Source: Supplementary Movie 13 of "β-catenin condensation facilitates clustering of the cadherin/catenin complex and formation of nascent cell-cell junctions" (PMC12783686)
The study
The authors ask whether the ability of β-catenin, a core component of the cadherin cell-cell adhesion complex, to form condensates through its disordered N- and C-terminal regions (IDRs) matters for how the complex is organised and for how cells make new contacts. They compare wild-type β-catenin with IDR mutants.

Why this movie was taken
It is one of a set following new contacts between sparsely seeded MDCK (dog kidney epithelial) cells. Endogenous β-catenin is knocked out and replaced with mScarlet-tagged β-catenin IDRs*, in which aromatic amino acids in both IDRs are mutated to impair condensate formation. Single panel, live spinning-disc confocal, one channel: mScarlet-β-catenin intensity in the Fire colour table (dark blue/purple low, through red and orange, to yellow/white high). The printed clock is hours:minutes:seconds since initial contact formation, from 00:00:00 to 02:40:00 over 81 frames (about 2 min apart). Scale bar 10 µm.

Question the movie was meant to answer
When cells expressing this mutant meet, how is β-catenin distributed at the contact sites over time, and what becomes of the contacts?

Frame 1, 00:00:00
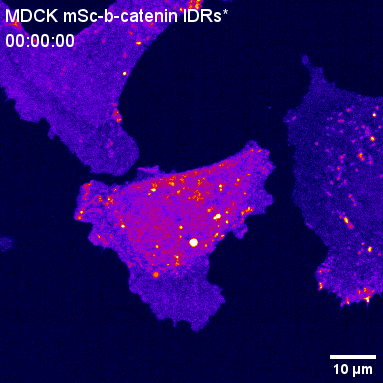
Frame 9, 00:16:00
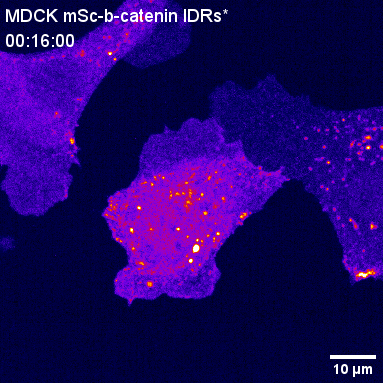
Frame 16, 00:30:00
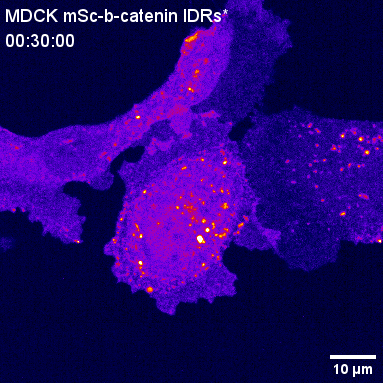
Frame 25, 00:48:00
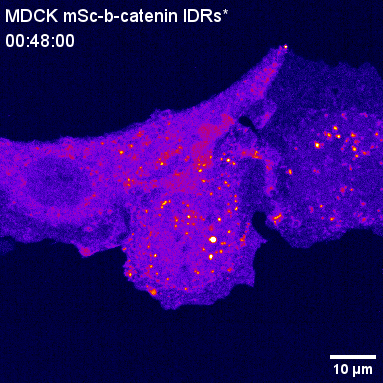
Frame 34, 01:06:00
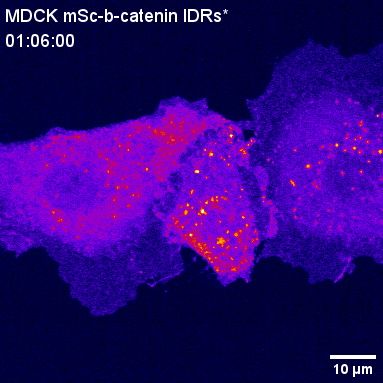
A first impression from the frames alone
A β-catenin-rich spot stays nearly fixed on the substrate, is apparently left behind when the central cell retracts, and shifts once the upper cell's lamellipodium covers it. Seen: a small bright spot sits at the central cell's lower corner and drifts only a few micrometres over 0:00-0:54, while the cell body reshapes and other puncta move. The corner withdraws around 0:54-0:58. Spots on strand-like remnants then remain at about the same place from 1:04 to 1:26, and the upper cell's lamellipodium spreads over them. A spot there then moves a few micrometres toward the upper cell's body from 1:30 and remains visible to about 1:48. Inference: this could be a membrane footprint or retraction-fibre remnant carrying cadherin-catenin, later pulled or taken up by the neighbour. That would be a route by which failed contacts or migration shed mutant catenin and pass it between cells. It also suggests an anchored point around which the cell pivots. The notes mention retraction fibres but not this spot. Continuity through 0:54-1:04 is not certain in sampled frames.

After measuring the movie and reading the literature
Neighbour cell moves another cell's leftover threads
When one kidney cell pulled back it left thin β-catenin-bearing threads on the dish, and in one clear event a thread junction turned into a bright bead while a neighbouring cell lay over it and then moved with that neighbour; the bright spot first noticed in the retracting cell was a different object.

What cannot be settled comes first. There is one colour, one plane and one clear bead event, so who shed the material, whether the neighbour caused the bead, and whether it was taken inside are all untested.

The first reader joined two objects. The corner spot is real in 28 of 28 frames but drifts 4.4 µm, so it is not fixed to the dish. When the corner withdraws between frames 28 and 29, no residue of its brightness stays. A punctum of matching brightness lies in the retracted edge 6 µm away; other bright puncta there make the match likely, not proven. No anchor or pivot is supported.

The withdrawal leaves a fan of thin fibres with a Y-shaped junction on ground the central cell had covered. The junction, 2.8 µm from the lost spot, stays in place to about 0.1 µm. It dims from 754 to 493 units over frames 33-37. The upper cell's lamellipodium covers it at frames 38-40 and withdraws, exposing a round bead of 1180-1471 units. The total in the surrounding box is about the same before and after (1653-2056 against 1732-1758), allowing for scatter and some lost area, so gathering of existing material is enough to explain it. On the second crossing the bead jumps 2.5 µm and wanders in the neighbour's lamella until at least frame 55. A second bead is also carried inward, making 2 of 2 moved, though it rose only modestly and began to shift just before full coverage.

As a control for spontaneous growth, uncovered remnants were followed: 0 of 16 dots in Movie 14 and 0 of 7 other beads here brightened 1.5-fold, while the same measurement finds the main bead's rise. Most are isolated dots rather than junctions, so pearling at a junction remains a strong rival at about 40%.

Against the reading, compaction did not repeat: in Movie 14, 1 tracked dot was covered and shifted about 2 µm without steady brightening. No covered remnants were seen in the other four movies opened, two of them sampled only as overviews. Nothing links this to failed contacts or to the mutation.

The paper does not discuss it in the passages and figures viewed (Figure 6, Supplementary Figure 6, Methods). Junction beads and their engulfment by other cells are known from migrasome work. What remains is a modest new case: β-catenin on remnants that a neighbour moves, with an unproven hint that the neighbour's crossing forms the bead.

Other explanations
(a) The corner spot itself was left behind and became the bead: about 5%. Bead site 2.8 µm away and a dim fibre junction for several frames; no residue of its brightness.
(b) Spontaneous pearling or migrasome-like swelling at a junction, merely coinciding with coverage: about 40%. For: junctions are the known preferred site; one event only; beading visible by frame 37. Against: the junction was dimming, not growing, before coverage, and 0 of 16 and 0 of 7 uncovered dots or beads grew. Those controls are mostly isolated dots, not junctions, so they are imperfect.
(c) Neighbour adds its own catenin: about 10%. Box total unchanged, but the box loses area and varies by 20-25%, so a small share cannot be excluded.
(d) Debris from the start: under 3%.
(e) Drift or focus: under 3% for the bead's jump, since other fibre dots stay put; focus may explain the loss after frame 55.
(f) Anchored pivot for the cell: not supported.

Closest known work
Nearest opened: PMC11473597 (passages): migrasomes form at fibre junctions or tips and transfer contents when engulfed by surrounding cells. Same: junction bead later handled by another cell. Left as new: β-catenin on the remnant, and possible bead formation under the neighbour (1 event, cause untested).
PMC7617726 (opened, passages): junctions preferred, broken fibres pearl, recipient uptake; differs in that swelling is intrinsic.
PMC8026638 (not opened, listing): lateral transfer of mRNA and protein by migrasomes.
PMC3946293 (not opened, abstract): VE-cadherin trans-endocytosis with junction and cytoplasmic components at intact endothelial junctions; similar cargo, different source.

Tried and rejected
Continuity of the corner spot across frames 28-29: rejected. First tracker slid off the bead after frame 44; replaced, which fails after frame 55; later values unused. Wide fibre polygon depended on cell masking; replaced by smaller boxes. Outer-fibre total falls 998, 853, 552 (frames 37, 41, 42) with falling area, so unused; it leaves room for outer material to have entered the bead or cell. Left-edge debris as drift reference failed. My earlier statement that uncovered beads stay flat rested on two beads; it now rests on 16 (Movie 14) and 7 (Movie 13).

